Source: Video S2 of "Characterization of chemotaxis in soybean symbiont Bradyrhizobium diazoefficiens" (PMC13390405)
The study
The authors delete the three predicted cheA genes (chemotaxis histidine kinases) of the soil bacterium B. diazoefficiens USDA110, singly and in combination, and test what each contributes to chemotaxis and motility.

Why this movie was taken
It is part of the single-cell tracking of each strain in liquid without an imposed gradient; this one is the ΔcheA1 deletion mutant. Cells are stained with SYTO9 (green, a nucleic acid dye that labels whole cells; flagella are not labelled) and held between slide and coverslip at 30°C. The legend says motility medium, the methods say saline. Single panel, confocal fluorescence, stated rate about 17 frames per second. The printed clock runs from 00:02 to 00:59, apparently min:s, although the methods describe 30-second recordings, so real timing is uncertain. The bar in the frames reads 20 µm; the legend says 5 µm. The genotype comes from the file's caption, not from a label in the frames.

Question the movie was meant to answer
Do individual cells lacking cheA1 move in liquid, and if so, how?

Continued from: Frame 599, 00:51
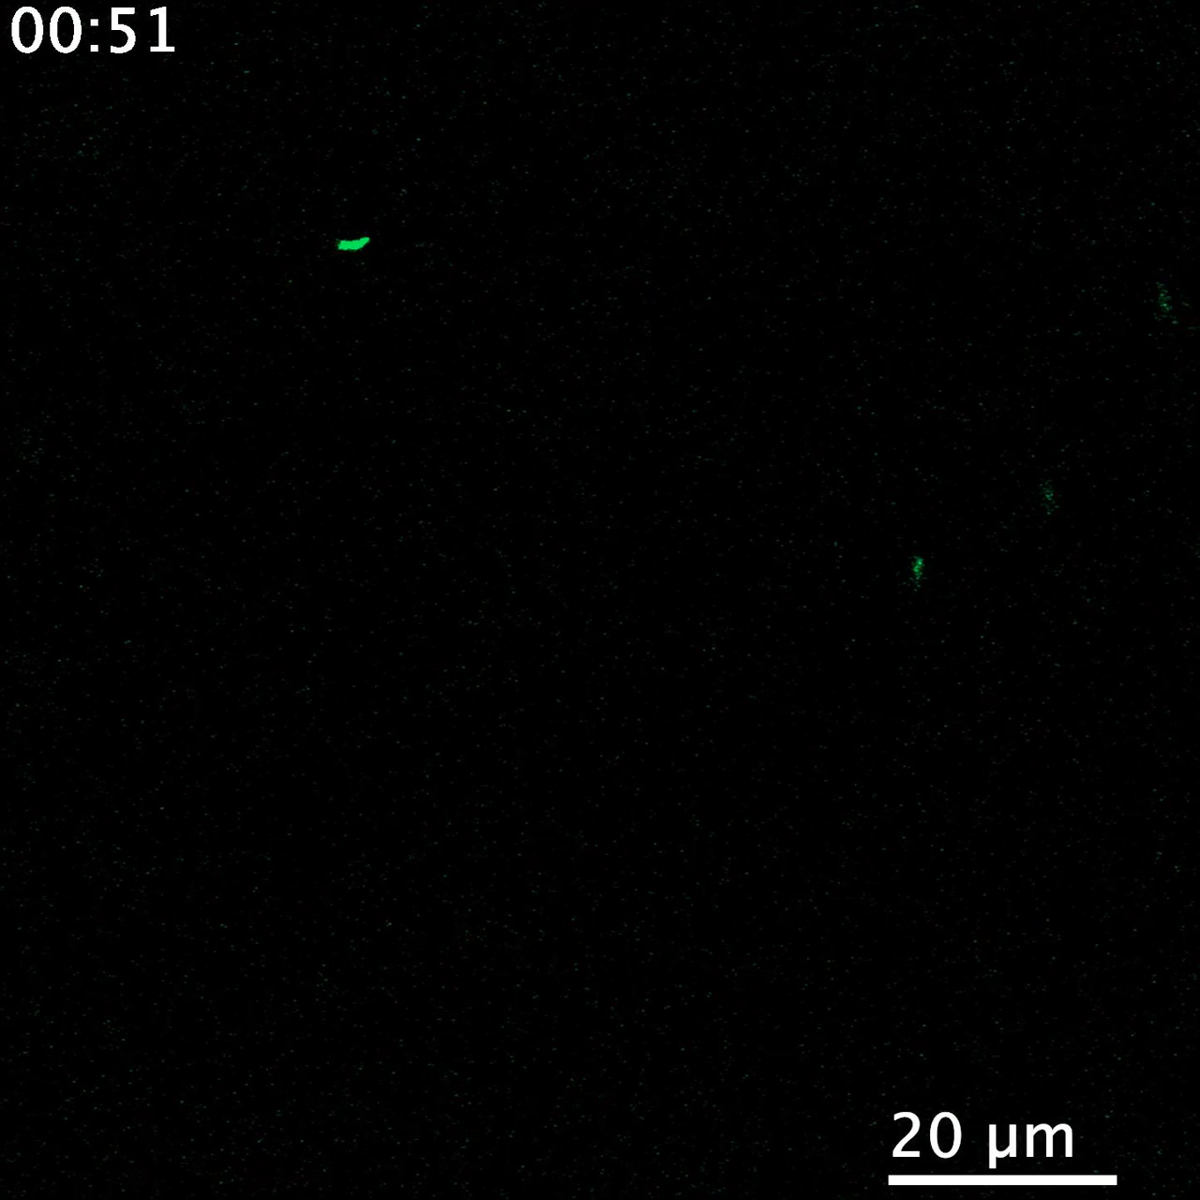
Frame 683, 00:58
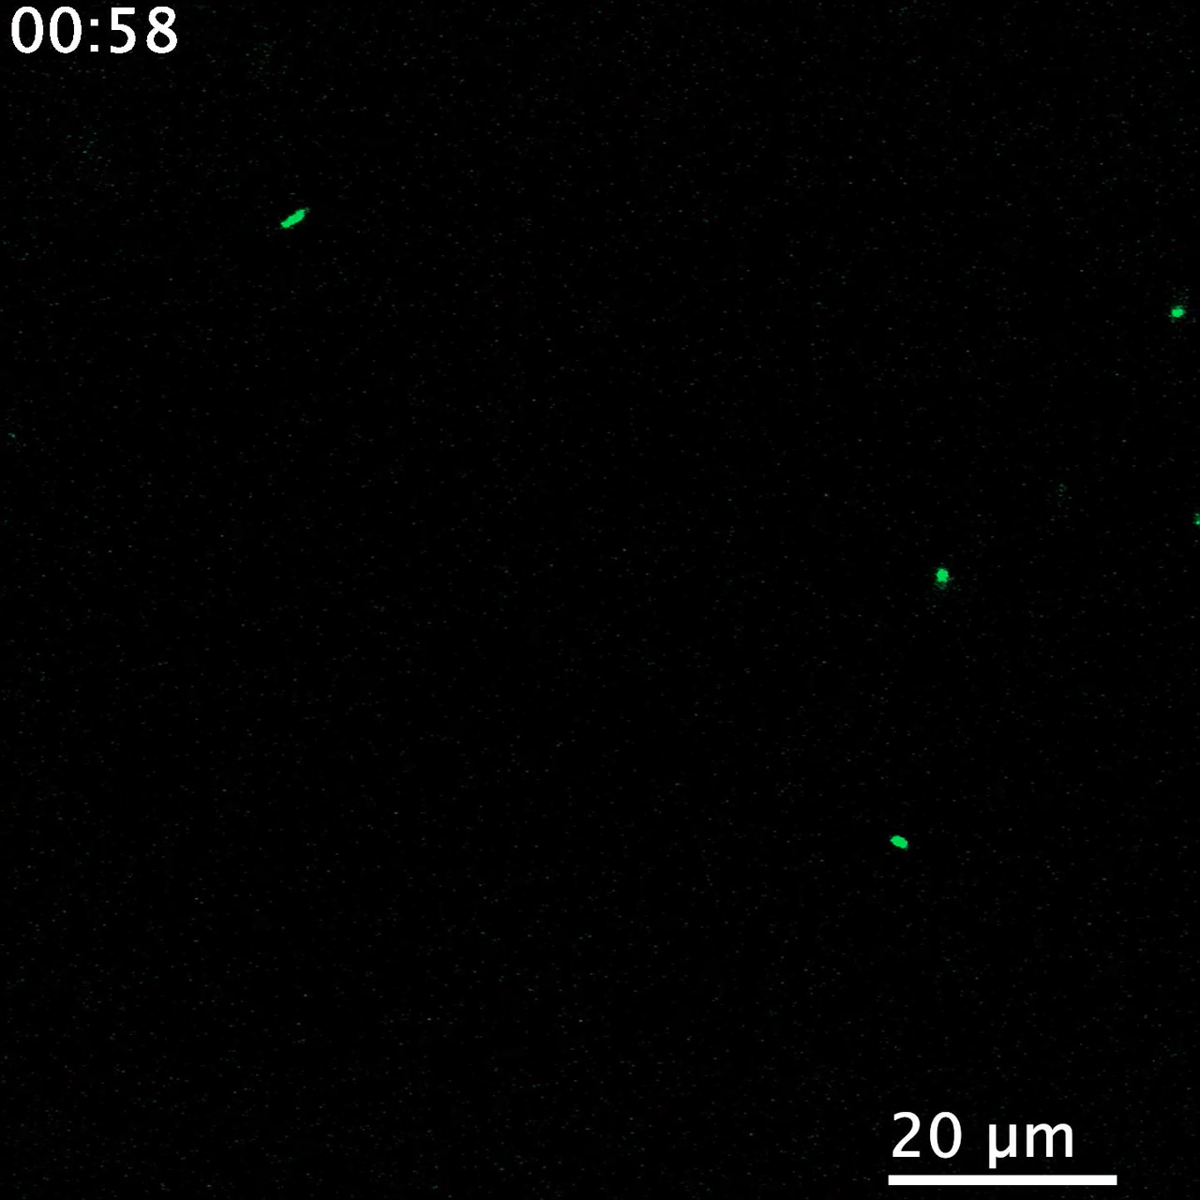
A slow ΔcheA1 swimmer crosses the lower right, showing that swimmers differ in speed and not only in direction. From 00:56 it travels about 21 µm down and right in 2 clock seconds, near 10 µm/s by the printed bar, while its body tilts one way and the other across an almost straight course. That rocking could be the body counter-rotating against its flagella, sampled at intervals. It is probably the same cell that crept left at about 4 µm/s just before, blurred, and turned back. Thrust is weak here, but the course is far too directed for diffusion. Elsewhere a cell at lower left moves about 6 µm in half a second, and the rod below the right resident arrives at nearly 20 µm/s.

The upper resident drifts about 6 µm left over 7 clock seconds, in steps of 2 µm or less, while dimming and sharpening. That is about twice what its earlier wandering predicts, so weak propulsion or a local current is possible. The right resident moves about 2 µm the other way while tipping between side-on and compact, so shared flow is unlikely. The right-edge cell sharpens gradually almost in place. A blurred body also sharpens briefly where the chain faded out, possibly part of it returning to focus.

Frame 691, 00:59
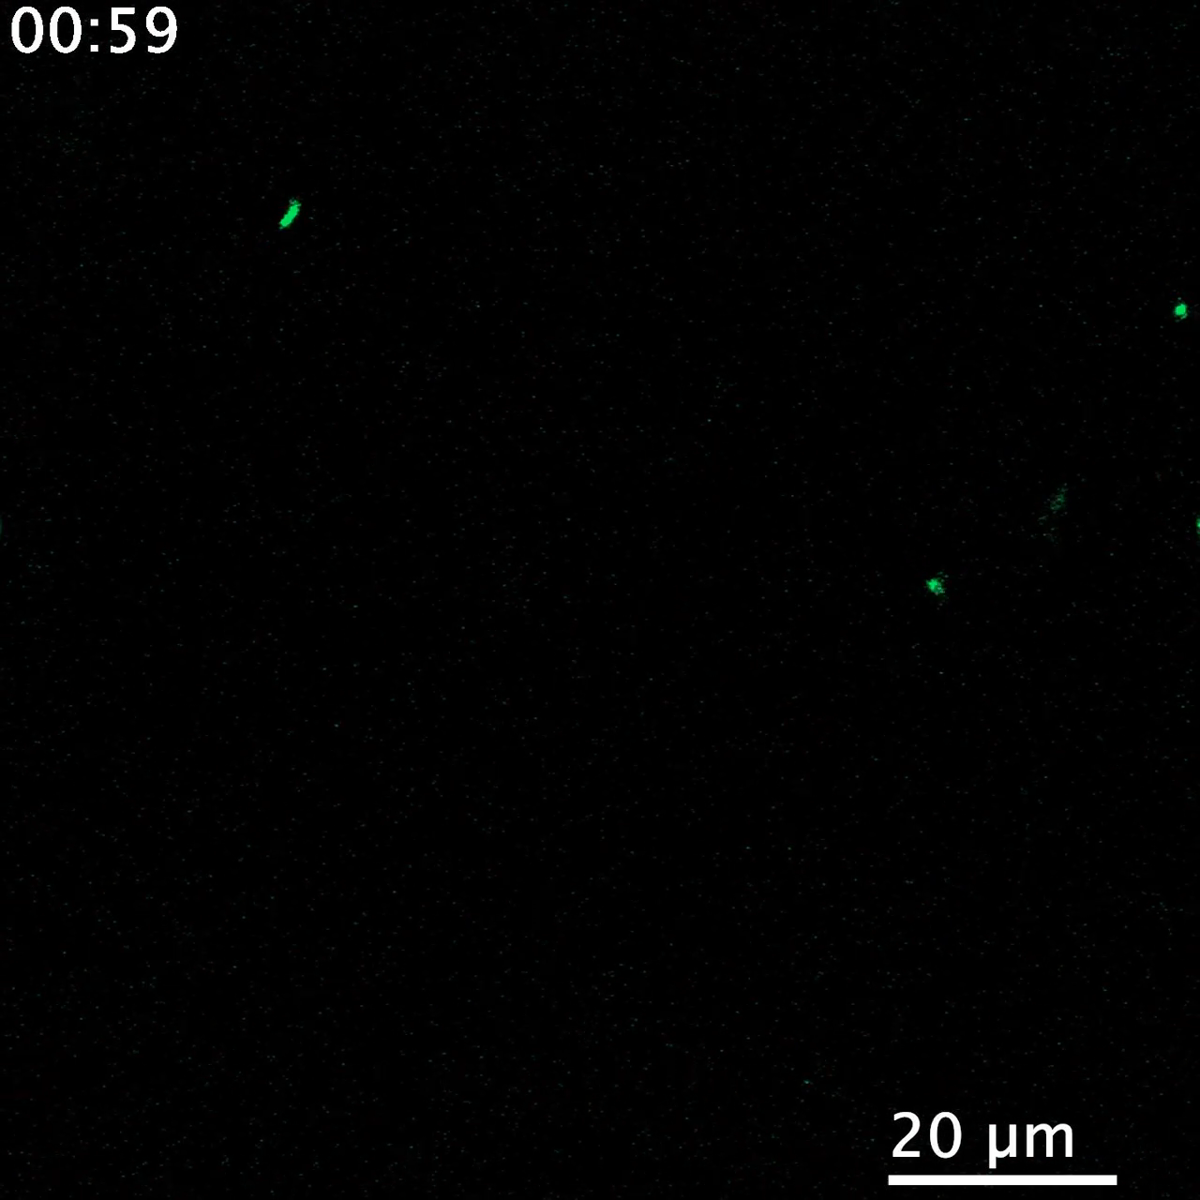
The movie ends with the ΔcheA1 cells still in two groups: a swimmer leaves and the residents only jiggle. The rod below the right resident disappears from the section within a fraction of a clock second, too abruptly for sinking, so it probably swam out on working flagella; its path and any turn are unseen.

The upper resident swings about 25–30° while its centre shifts roughly 0.5 µm, as expected from rotational diffusion of a 2–3 µm rod. The right resident dims, looks briefly elongated, then compacts again within about 1 µm, consistent with passive tipping through focus. The edge cell barely moves.

Overall, CheA1 is not required for swimming. Pauses, sharp turns and a clear reversal at 00:38 show that pace and direction can still change without it, but whether CheA2, CheA3 or the motor alone is responsible cannot be told here. Residents diffuse at about the rate expected of bacteria this size under the 20 µm bar, which supports the printed scale; the clock remains less certain.

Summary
*Bradyrhizobium diazoefficiens* swims with flagella whose motors are powered by ion flow. CheA kinases, acting through CheY, are known to adjust motor rotation but not to power it. In this ΔcheA1 movie the cells fall into two groups throughout. Residents jiggle, tip between side-on and compact, and fade or sharpen over seconds while usually shifting 1–3 µm, with diffusion of roughly 0.1–0.25 µm²/s, as Brownian motion predicts. Other cells swim through the thin optical section. Many can be followed for half a second to two seconds: straight runs near 25 µm/s (00:12–00:16), smooth arcs at 16–18 µm/s (00:24–00:25, 00:46–00:48) and slow travel near 10 µm/s (00:56–00:58). Some runs are broken by a pause (00:30), by slowing with a turn (00:17, 00:34, 00:42) or by reversal, clearest at 00:38 and probable at 00:07, 00:21 and 00:42. Almost no swimmer is in focus around 00:51, but others cross afterwards, so motility persists.

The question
The movie answers it. Cells lacking cheA1 do swim: steps of 3–5 µm every 0.17 clock seconds far exceed diffusion, while residents beside them barely travel. They move in straight or gently curved runs, mostly at 10–25 µm/s, and they can still slow, turn and reverse. The 20 µm bar is probably right: a 5 µm bar would make residents diffuse about sixteen times more slowly, too slowly for bacteria, and wild-type runs of 28.8 µm/s are known (PMC4823718). If the real rate is 17 frames per second, speeds would be about 1.5 times higher. The paper's wild-type movie shows the same two groups with a similar spread of swimming speeds, so no gross motility defect is evident. One short movie per strain, with paths cut off by focus, cannot show whether turns or reversals are rarer or commoner without CheA1.

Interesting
First, the reversal at 00:38: a rod swims in about 11 µm, stops within about 0.2 seconds and goes back along its own line. Confidence is high. Wild-type cells mainly change direction by run–reverse swimming (PMC4823718), so CheA1 seems dispensable for it. CheA2 or CheA3 may signal the motor, or it may switch unaided. Reversal counts in wild type, each single mutant and the triple cheA mutant, with labelled flagella, would decide.

Second, many cells stay passive beside swimmers, as some do in the wild-type movie, so this is not peculiar to the mutant. They could lack flagella, have idle motors, be dead or be loosely attached. The split is certain, its cause unknown. Flagellar staining and a viability dye would separate these explanations.

Third, at least three cells seem joined on the left around 00:24, and the bent body at 00:02 is part of this chain. The cells move, turn and leave focus together, and a swimmer changes course by about 50° as it passes them at 00:12. Incomplete separation or pole-to-pole adhesion could explain the chain, and contact or drag could explain the turn. A membrane stain, time-lapse growth and counts of chains per strain would test the first.

